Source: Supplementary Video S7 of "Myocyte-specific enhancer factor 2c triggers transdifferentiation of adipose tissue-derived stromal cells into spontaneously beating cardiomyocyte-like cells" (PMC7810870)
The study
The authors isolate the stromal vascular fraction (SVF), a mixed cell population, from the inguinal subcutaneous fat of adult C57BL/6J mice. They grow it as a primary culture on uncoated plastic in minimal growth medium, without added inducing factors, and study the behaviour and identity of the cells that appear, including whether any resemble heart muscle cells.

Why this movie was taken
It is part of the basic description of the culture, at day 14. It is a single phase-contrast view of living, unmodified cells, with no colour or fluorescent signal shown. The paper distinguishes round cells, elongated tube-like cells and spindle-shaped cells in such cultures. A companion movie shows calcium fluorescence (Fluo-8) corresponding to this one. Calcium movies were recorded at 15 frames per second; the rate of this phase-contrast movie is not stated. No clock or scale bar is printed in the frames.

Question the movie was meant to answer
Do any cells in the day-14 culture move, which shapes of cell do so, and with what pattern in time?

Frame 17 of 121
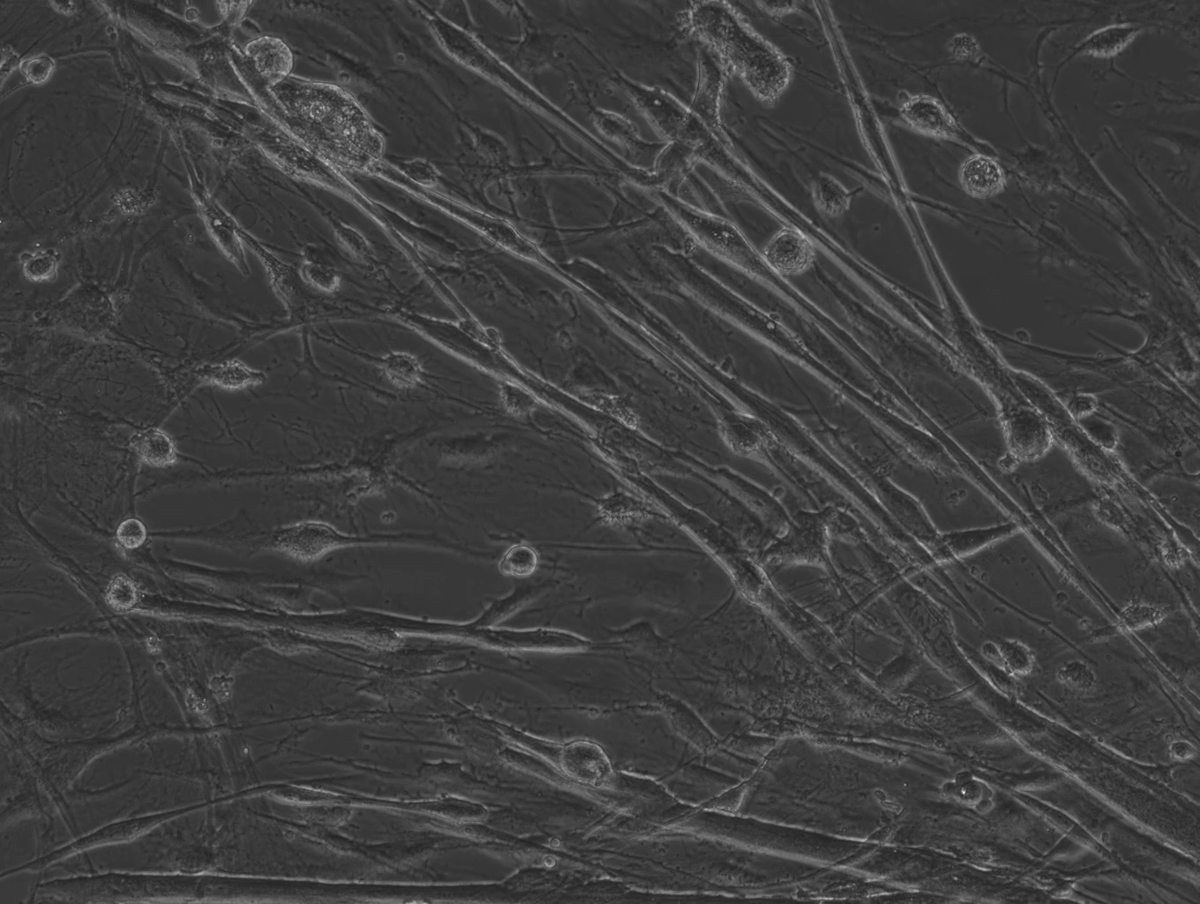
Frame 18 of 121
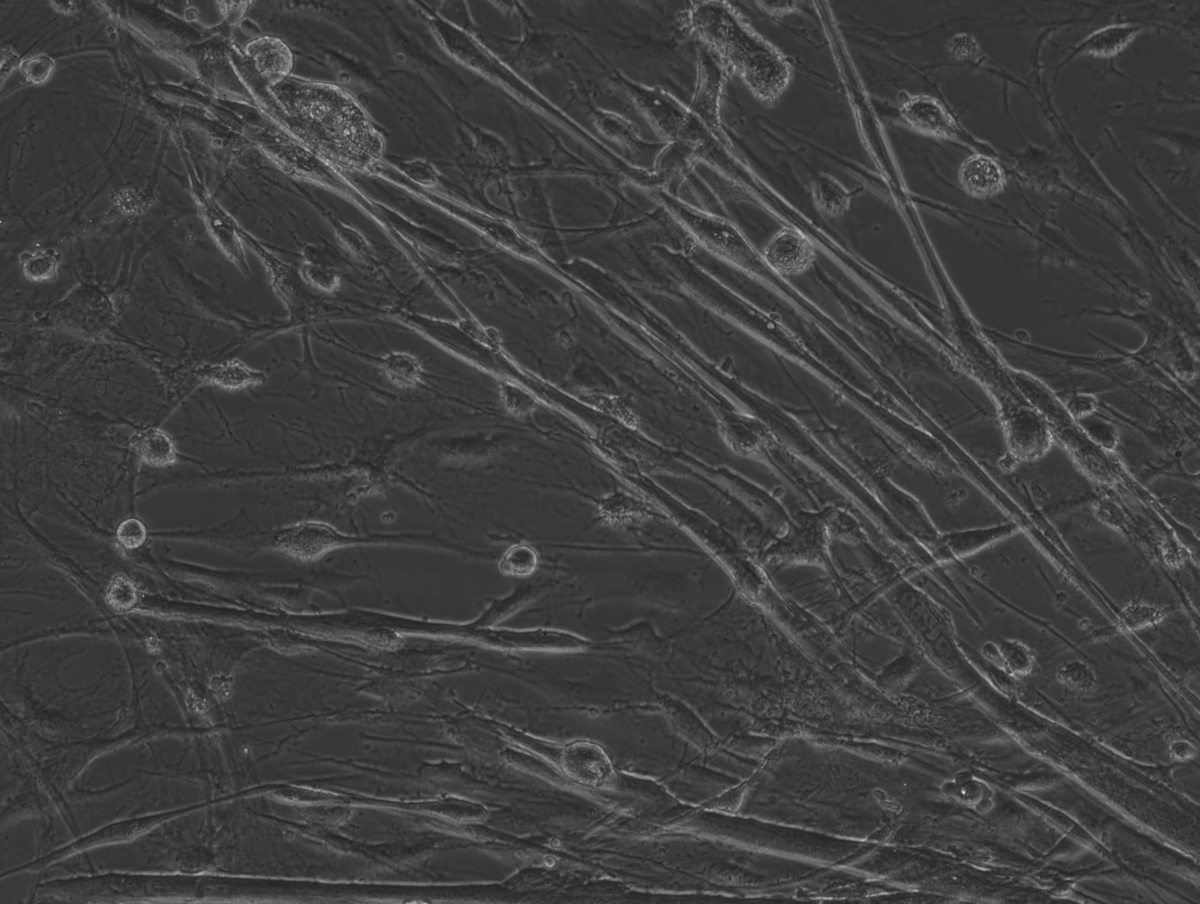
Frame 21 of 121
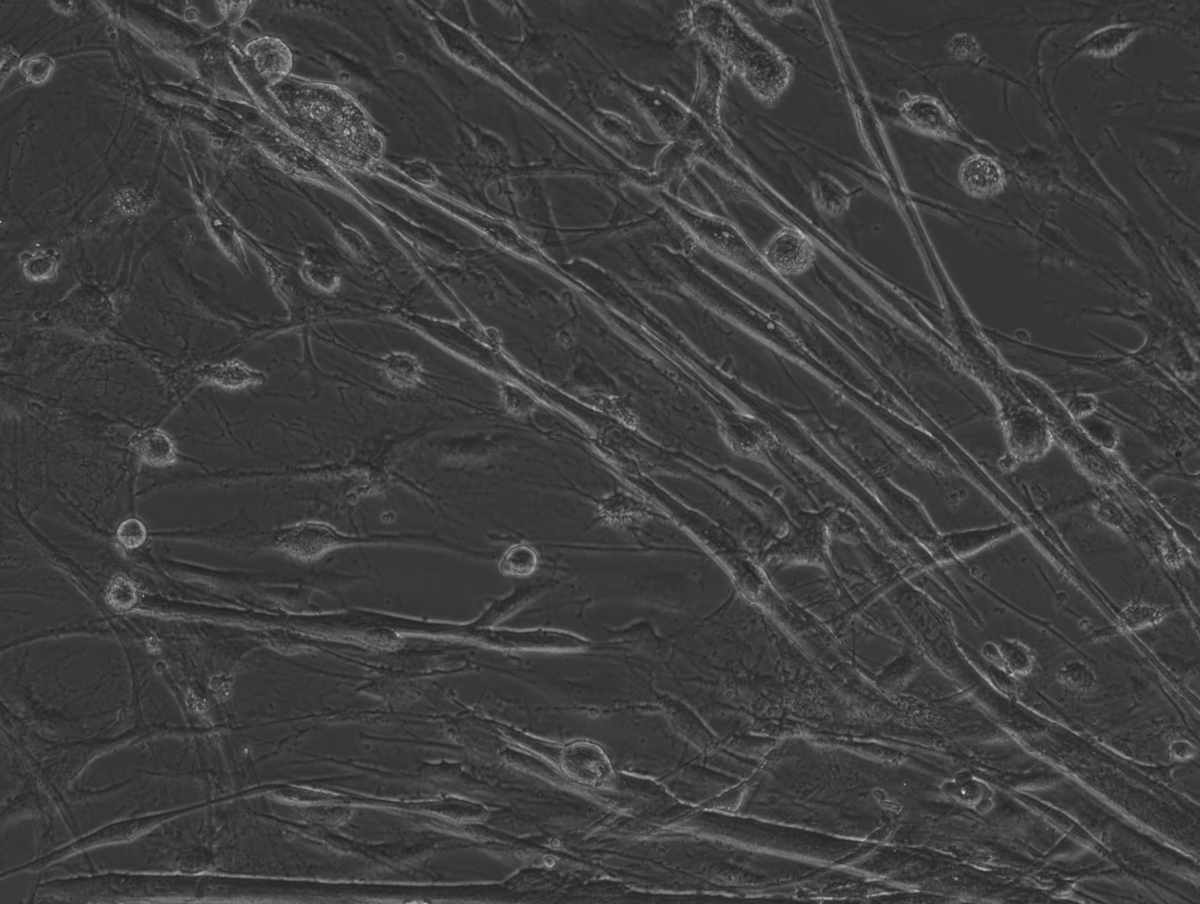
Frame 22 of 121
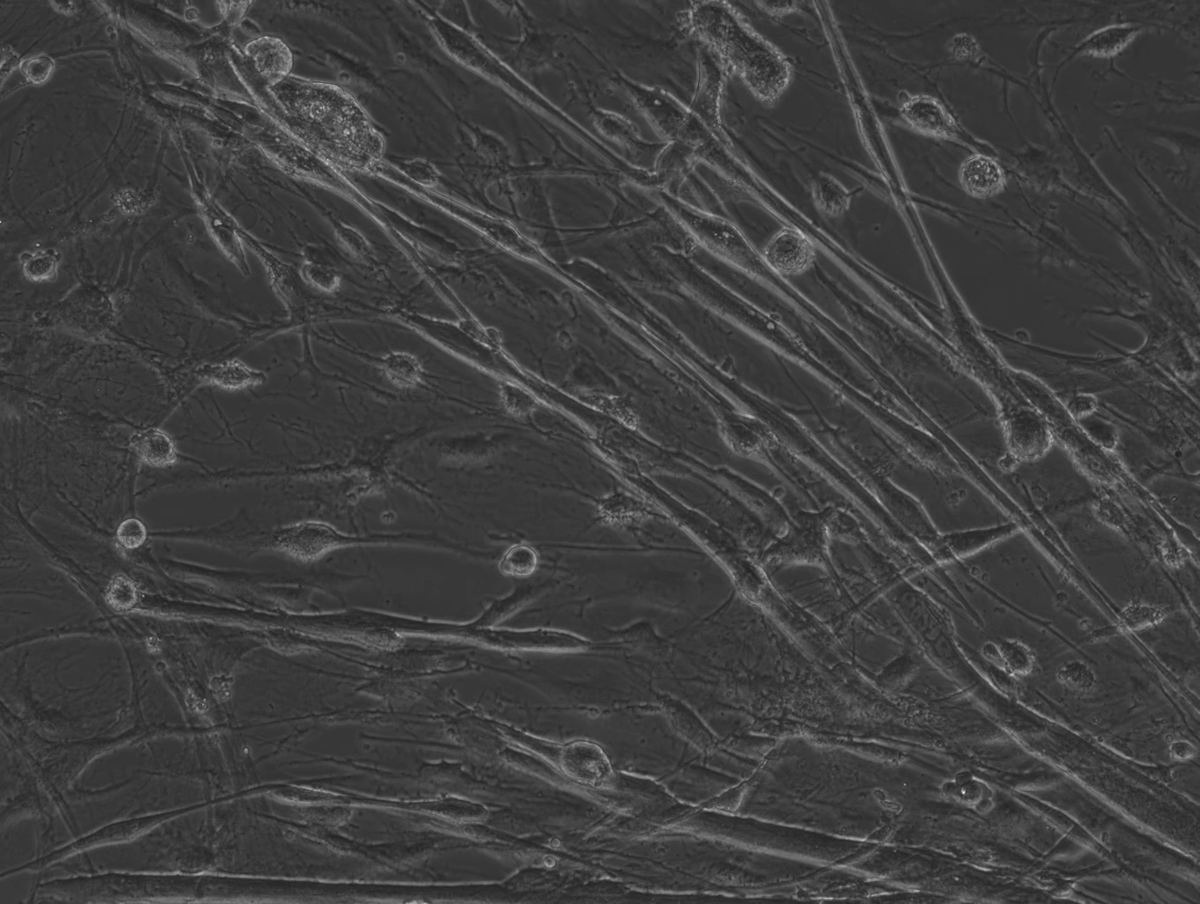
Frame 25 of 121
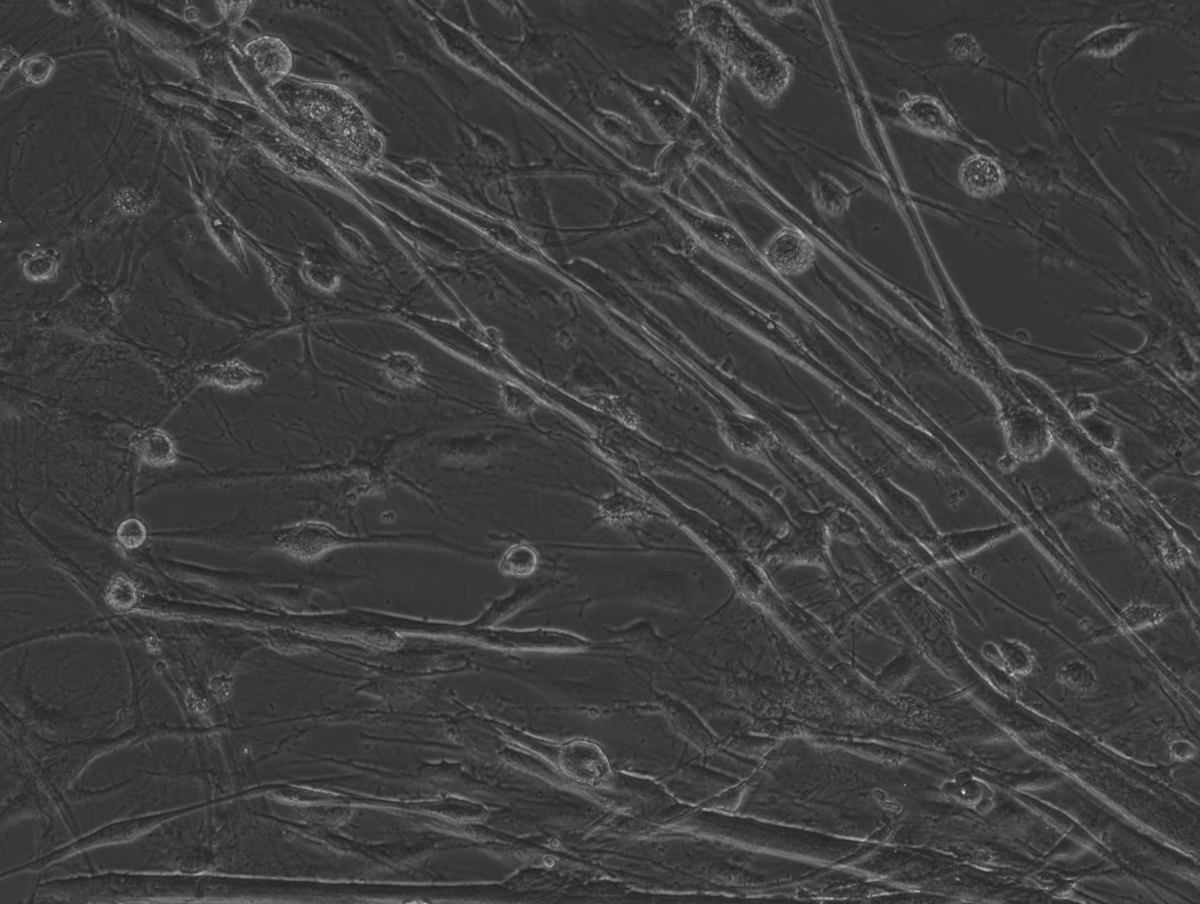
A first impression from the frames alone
Flank tube contractions always start at or just after a head beat, although most head beats are not locked one-to-one. Seen: the four flank onsets (15, 35, 61, 105) fall zero to two frames after head onsets (15, 34, 61, 105). Inference: eight head beats with a three-frame window cover about 24 of about 120 frames, so four independent onsets would all land there with probability near 0.2 to the fourth, or 0.0016. The window was chosen after looking and n is four, so this is a guide only. It makes chance meeting less likely than the notes allowed and favours an electrical or stretch-mediated link, or a common driver. Same-frame onsets leave the direction open.

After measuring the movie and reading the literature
Slow fibre fires only with faster neighbour's beats
In one two-week culture of mouse fat cells, all 4 contractions of a slow chain of fibres, and all 7 of its calcium pulses in a second recording, began within about one frame of a faster fibre's beat, yet the chain skipped nearly half of that fibre's beats; why is untested.

Fat-derived cultures at day 14 hold many tube-like cells that twitch at different rates. Does a slower chain on the flank of one bundle take its timing from a faster tube at its head? No test of cause was possible here, and the only pair scored in another culture, in S2, beat without locking (6 of 14 matches, p 0.50). What follows concerns one pair in one field.

The observation holds. Tracking gave eight head beats and four flank contractions, and 4 of 4 flank contractions began within about a frame after a head beat. The head led each time, by 0.25 to 1.2 frames. At three fully recorded head beats in between, the flank moved no more than 0.12 pixel, so these skips are real. One lower flank site departed from the pattern at frame 15, when neighbouring tubes pulled it.

The paper's calcium movie of the same field separates the tubes. The flank's two main bodies and a thin tube share one rhythm, and the thin tube begins in the head mass, overlapping the head tube. Overlap in a widefield image is not proof of contact. The flank made seven calcium rises, 7 of 7 with or one frame after one of twelve head rises. It therefore contracts by itself.

The statistics are weaker than the first reader said: about 0.01 to 0.02 for movement and 0.02 to 0.025 for calcium, with windows chosen after looking. The calcium window covers 60% of the record, plain correlation is 0.18, and an unrelated neighbour scored six of seven (p 0.10). Two others did not match.

The best reading, at about 55%, is a weak link that passes only some beats. Its nature and direction are inferred. Stretch is less likely, since the largest head beat evoked nothing, though the head mass also contracted then. Refractoriness alone fails: the flank fired 20 frames after one contraction yet ignored a beat 28 frames after another. Chance, a common driver and return drive remain possible. Compression makes sub-frame leads tentative.

Figure 1e-f shows stills of this experiment without timing traces; the paper reports synchrony and infers electrical connection at day 28, with connexin 43. Loss and recovery of synchrony between weakly joined heart cells is known (PMC3123623), as is the passage from independent to joint beating in rat fat cultures (PMC5290532). What remains new is one example of partial locking in an uninduced fat-derived culture. A longer, faster recording with a gap-junction blocker would test it.

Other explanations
(1) Chance overlap of independent pacemakers, about 18%. For: p only 0.01-0.03 per record with windows chosen after looking; F matched A2 6 of 7 (p 0.10); S2 pair unlocked. Against: two recordings agree; D (1 of 3) and E (4 of 8) do not match.
(2) Stretch triggering, about 13%. Against: the largest head beat (76, 0.92 px) drew no response while beats of 0.64-0.87 px did. But the head mass itself contracted at 77-78, which may inflate that beat or change the pull, so this evidence is modest.
(3) Common driver or flank-to-head drive, about 13%. For: 4 of 7 calcium onsets are same-frame; the short head interval 50 to 61 ended on a shared beat; other tubes twitched about one frame after shared beat 15. Against: the head leads in movement, but the flank's slower rise could feign this.
(4) Passive drag, camera or stage shift, 1% or less: separate calcium rises, no drift, no flank motion at head-only beats. Local drag does occur elsewhere (mid tube D; lowest flank site at frame 15).
Whether the cells are cardiac or skeletal-like (MyoD1 in 81% of cTnT-positive cells at day 14) is a separate, open question.

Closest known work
Nearest: PMC3123623 (passages read): cardiomyocyte networks joined by fibroblasts lose and regain synchrony, with propagation delay. Same: intermittent coupling between beating units. Different: primary cardiomyocytes in designed chambers. Left as new: one example of a slower chain firing only on a subset of a neighbour's beats in an uninduced fat-derived culture. Others: PMC5290532 (passages read): rat fat SVF tubes beat independently, then concurrently after fusion; no partial locking in those passages. PMC517946 (passages read): two rat heart cells synchronise within 90 min of contact. PMC8178324 (passages read): joined cardiomyocyte clusters synchronise at a slower rate. PMC8313529 (not opened; abstract opening only): mechanical communication between cardiac spheroids.

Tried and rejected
Drift and frame repeats: no explanation for the locking. Passive drag of the flank: rejected. Refractory-only skipping: rejected by the 20- and 28-frame intervals. Movement controls not locked to the head: F (p 0.15-0.18), E (p 0.99), tail (p 0.45); another right-flank site p 0.10. The bottom and thick bottom-right tubes twitched once, about one frame after shared beat 15, and cannot be tested (p 0.23). Mid tube D moves with every tracked head beat but has a different calcium rhythm, so its movement is read as drag. No rate in Hz: the frame rate is unstated.

